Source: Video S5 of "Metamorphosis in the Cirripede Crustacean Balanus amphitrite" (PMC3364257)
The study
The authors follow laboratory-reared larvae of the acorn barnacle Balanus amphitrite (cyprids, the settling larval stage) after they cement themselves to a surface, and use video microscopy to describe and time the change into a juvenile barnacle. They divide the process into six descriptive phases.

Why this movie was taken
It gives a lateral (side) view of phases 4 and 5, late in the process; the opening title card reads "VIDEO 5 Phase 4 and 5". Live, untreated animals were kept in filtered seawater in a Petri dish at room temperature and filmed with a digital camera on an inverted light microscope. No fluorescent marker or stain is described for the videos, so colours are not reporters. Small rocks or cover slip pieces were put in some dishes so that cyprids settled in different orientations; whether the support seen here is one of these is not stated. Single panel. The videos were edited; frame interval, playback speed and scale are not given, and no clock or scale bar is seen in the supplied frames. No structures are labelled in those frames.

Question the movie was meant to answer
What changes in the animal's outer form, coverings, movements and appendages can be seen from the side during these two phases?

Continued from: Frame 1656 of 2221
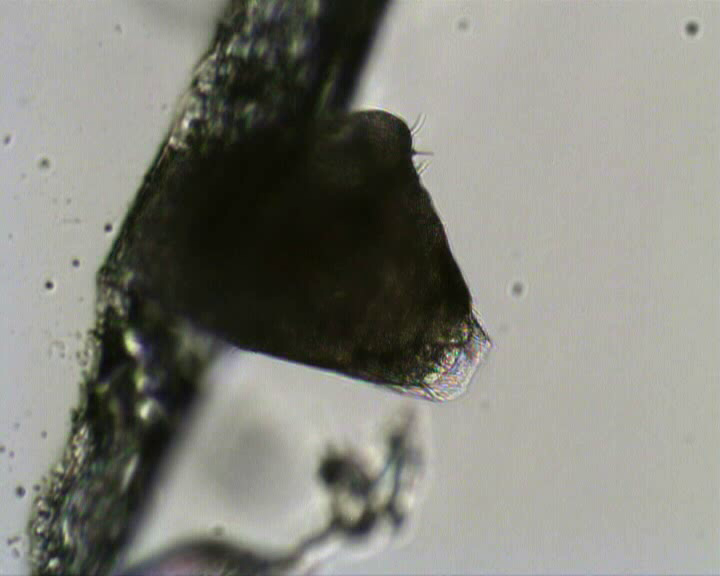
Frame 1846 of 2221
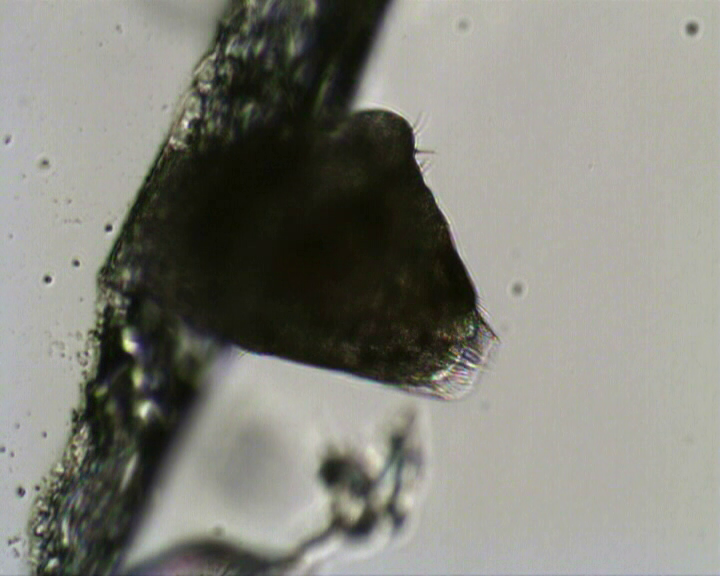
The juvenile is beating its cirri inside the mantle cavity while its extended body barely moves on the fixed base. A caption, "50 minutes later", confirms the edit I suspected, so this posture belongs to a later stage than the extension and withdrawal seen before.

Throughout the interval the tissue behind the collar shifts back and forth. Granular tissue and curved lines give way to dark, nearly parallel streaks that run through the collar, then clear and return many times, and now and then fine hairs briefly pass its edge. Deeper tissue shifts in the same rhythm, so whole limbs or the thorax probably move. The cast eyes and hood stay almost still, so this is the animal's own motion. The streaks are probably setae on the cirri, driven toward the opening and drawn back by limb and thoracic muscles; the steadier curved lines may be pleats in the soft margin.

Late in the interval the collar edges outward slightly and the flank ripples, small changes beside the beat within. Repeated internal strokes with little change in body shape are what the authors' "within" describes. They probably flush the cavity or exercise the limbs, and no cirrus extends as a feeding limb.

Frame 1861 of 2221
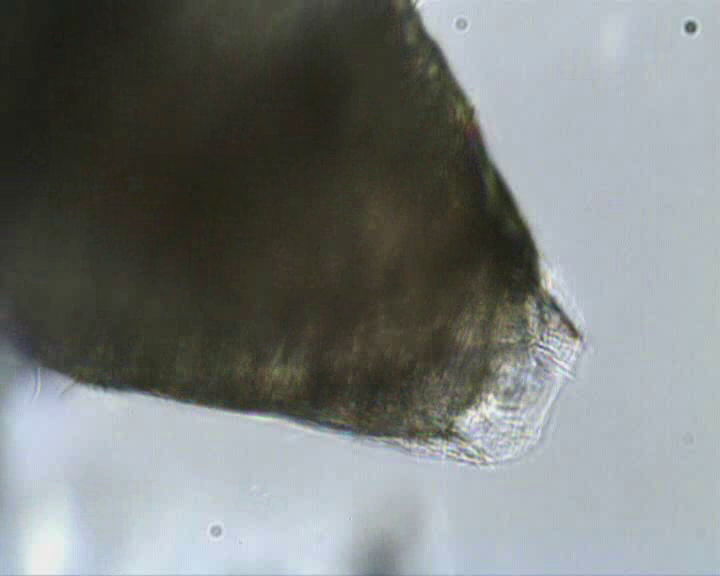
The juvenile keeps its extended, tapering shape while the film cuts to a closer view, so the change in size is magnification rather than growth, and any time lost at the cut is unknown. During the brief fade-in its outline holds still. Lines within the collar shift subtly, but brightening makes this too weak to follow a stroke of the beat seen in the wider view.

The closer view shows a clear, thin-walled collar projecting beyond denser tissue, with a firm, pointed corner on its outer side. This fits the flexible flaps that border the opening in barnacles generally, which can unfold while the stiffer wall supports them. Fine curved lines run across the collar, with short parallel ones near the pointed corner. Many of these look like folds in the membrane, as distinct from the straighter streaks that came and went with each stroke.

Paler streaks now show through the body wall, so stronger lighting may let internal limb movement be seen.

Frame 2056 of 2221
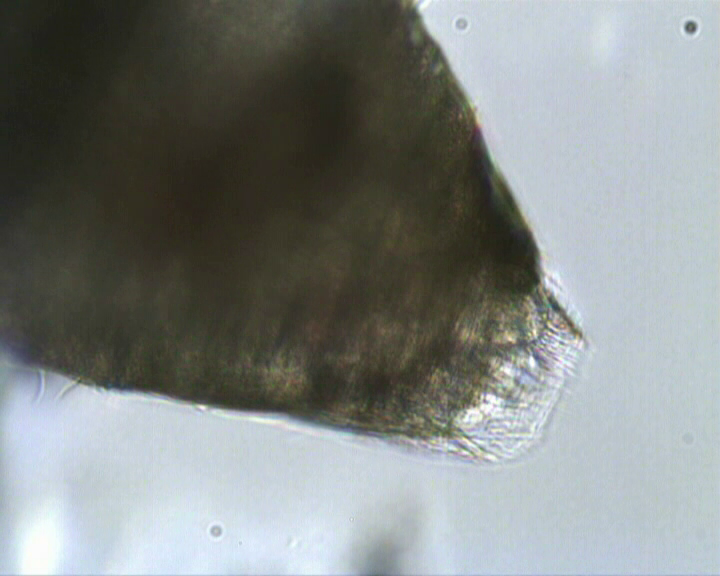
The juvenile is still beating its cirri inside the mantle cavity, and in this closer view their setae pass slightly out through the opening, as the authors' caption says: "beating cirri protrude slightly through the mantle aperture". The body wall and collar hardly move while tissue behind them shifts back and forth. Fine dark streaks fill the collar and several hairs pass its edge near the pointed corner, then the collar clears to its faint curved lines, and the streaks return and are later replaced by coarser, wedge-like bundles. Paler patches deeper inside shift in step, so whole limbs or the thorax probably move, not just the setae.

The strokes are uneven: some are brief, while in others the setae stay out longer before they are drawn back. The streaks that leave the opening are now clearly setae, while the steadier curved lines are probably folds of the collar. In barnacles generally, blood pressure helps extend the cirri and muscles curl them. Such shallow strokes probably flush the cavity or exercise the limbs; no full feeding fan emerges.

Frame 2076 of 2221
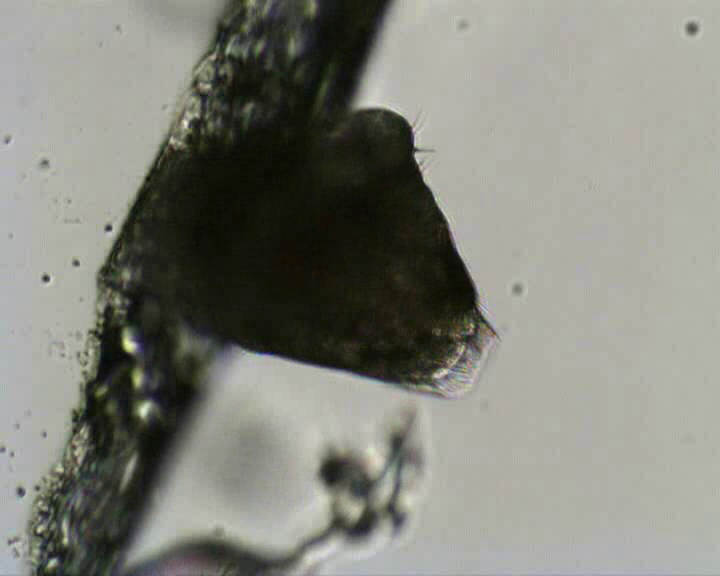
The juvenile keeps the extended posture it had before the close-up, with its limbs still housed inside, so cirral beating does not seem to depend on the large bending and lengthening used to shed the larval skin. The film cuts back to the wider view, with an unknown time gap. As the picture brightens, the bristled shoulder, sloping flank and open collar all hold still. Curved, layered streaks, probably cirral setae mixed with membrane folds, lie behind the collar, but no full stroke can be followed in this short stretch.

The whole animal now shows the division of labour that metamorphosis has produced: a broad base fixed to the support and a soft-edged aperture at the far end, from which the cirri can later feed. The cast eyes and carapace remain beside it, still joined by their cord but separated from the body by clear water, which supports complete shedding. No shell plates can be distinguished in the opaque wall.

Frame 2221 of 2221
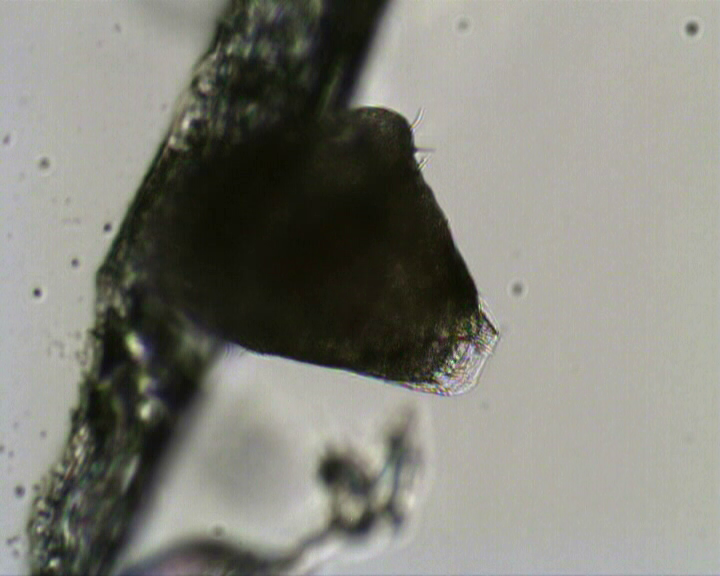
The juvenile ends the film still beating its cirri behind the open aperture, in the same extended posture and on the same fixed base. Its outline barely changes, so limb activity at this stage does not need the large body swings that freed it from the larval skin. Early in the interval the focus sweeps away and back, so changes in the collar there cannot be trusted. Once focus settles, dark streaks again move out into the collar, a few hairs pass its rim, and the collar clears again, several times over, while the support and cast eyes stay still. A finer, layered mesh along the collar's free edge stays in place, which fits a thin, pleated membrane with the setae moving behind it.

The aperture blurs and sharpens while the cast parts change focus differently, so the two lie at different depths. This supports separation of the shed parts from the tip. Fine strands, probably antennular cuticle, still join the eye pieces.

The juvenile has a soft, bristled wall and working limbs, but neither a feeding fan nor distinct shell plates can be seen. In this species the exoskeleton stays organic for the first hours, and calcite is found only days after metamorphosis (PMC7540746). In a companion video (S6) the authors show a full feeding basket 20 hours after phase 5.

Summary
A cemented barnacle becomes a juvenile by working its anchored body out of the larval skin, then moving limbs that were probably built beneath it. When first seen (frame 231), the epidermis had already parted from the carapace, which capped the free end. Between frames 231 and 1386, bursts of bending, lifting and retraction swung the body about its fixed base. Muscles probably supplied the force, with body fluid transmitting it. The carapace slid off with the thoracopod cuticle inside, crumpled cuticle near the base (from frame 261) proved to carry the compound eyes (labelled by 1045), and the tip was free by 1386. A card marks a two-minute gap, and by frame 1481 clear water separated the juvenile from its cast skin. It extended while tissue rocked inside it (frames 1481–1585), then abruptly withdrew and held still (1586–1653). After a further "50 minutes later" gap it held an extended posture, and its cirri beat inside the mantle cavity in every later view (frames 1661–2221). True speeds are unknown because the film is edited, includes a frozen frame (about 1057–1169) and carries no clock.

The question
The movie largely answers it. Outer form and coverings are clear: the body changes from a carapace-capped form to a blunt, then tapering juvenile with a soft-edged aperture (frames 231–1481, 1656). Vigorous body swings accompany shedding (frames 261–1386), whereas cirral beating occurs with an almost still body wall (frames 1661–2221) and probably already minutes after shedding (1525–1585). For appendages, thoracopod cuticle and compound eyes are cast off (frame 1176). The looped frame holding the eyes (frame 1481) is probably antennular cuticle, as labelled in the authors' companion side view (Video S3). Cirral setae protrude slightly through the aperture (frames 1861–2056), but whole cirri are never resolved. The fate of the tissue inside the antennules is not shown, nor are the parting of the last contacts, the exact onset of beating, or any true rate.

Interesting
First, the aperture's clear collar opened with extension and folded with withdrawal (frames 1481–1656). A matching border is labelled the apical crest of the mantle aperture in Video S3, so it is very probably juvenile tissue rather than cast skin. It may protect the cavity and let cirri pass. Blocking or trimming it in staged animals could test this.

Second, the eyes came away as pigmented bodies on what is probably antennular cuticle, with a cord to the carapace (frames 1176, 1481, 1656). The animal may discard eye tissue whole rather than resorb it. The linkage is well supported, but the tissue content is uncertain. Sectioning shed eyes and labelling photoreceptor proteins or nuclei would test this.

Third, the inner rocking seen during extension (frames 1525–1585) could not be detected once the body had withdrawn (1613–1653). The juvenile might already halt its limbs when it pulls in, like an adult barnacle closing. This is only a guess, since the contracted body is darker and could hide small strokes. Continuous, time-stamped filming under stronger light, with shadow or touch as a stimulus, could test it.

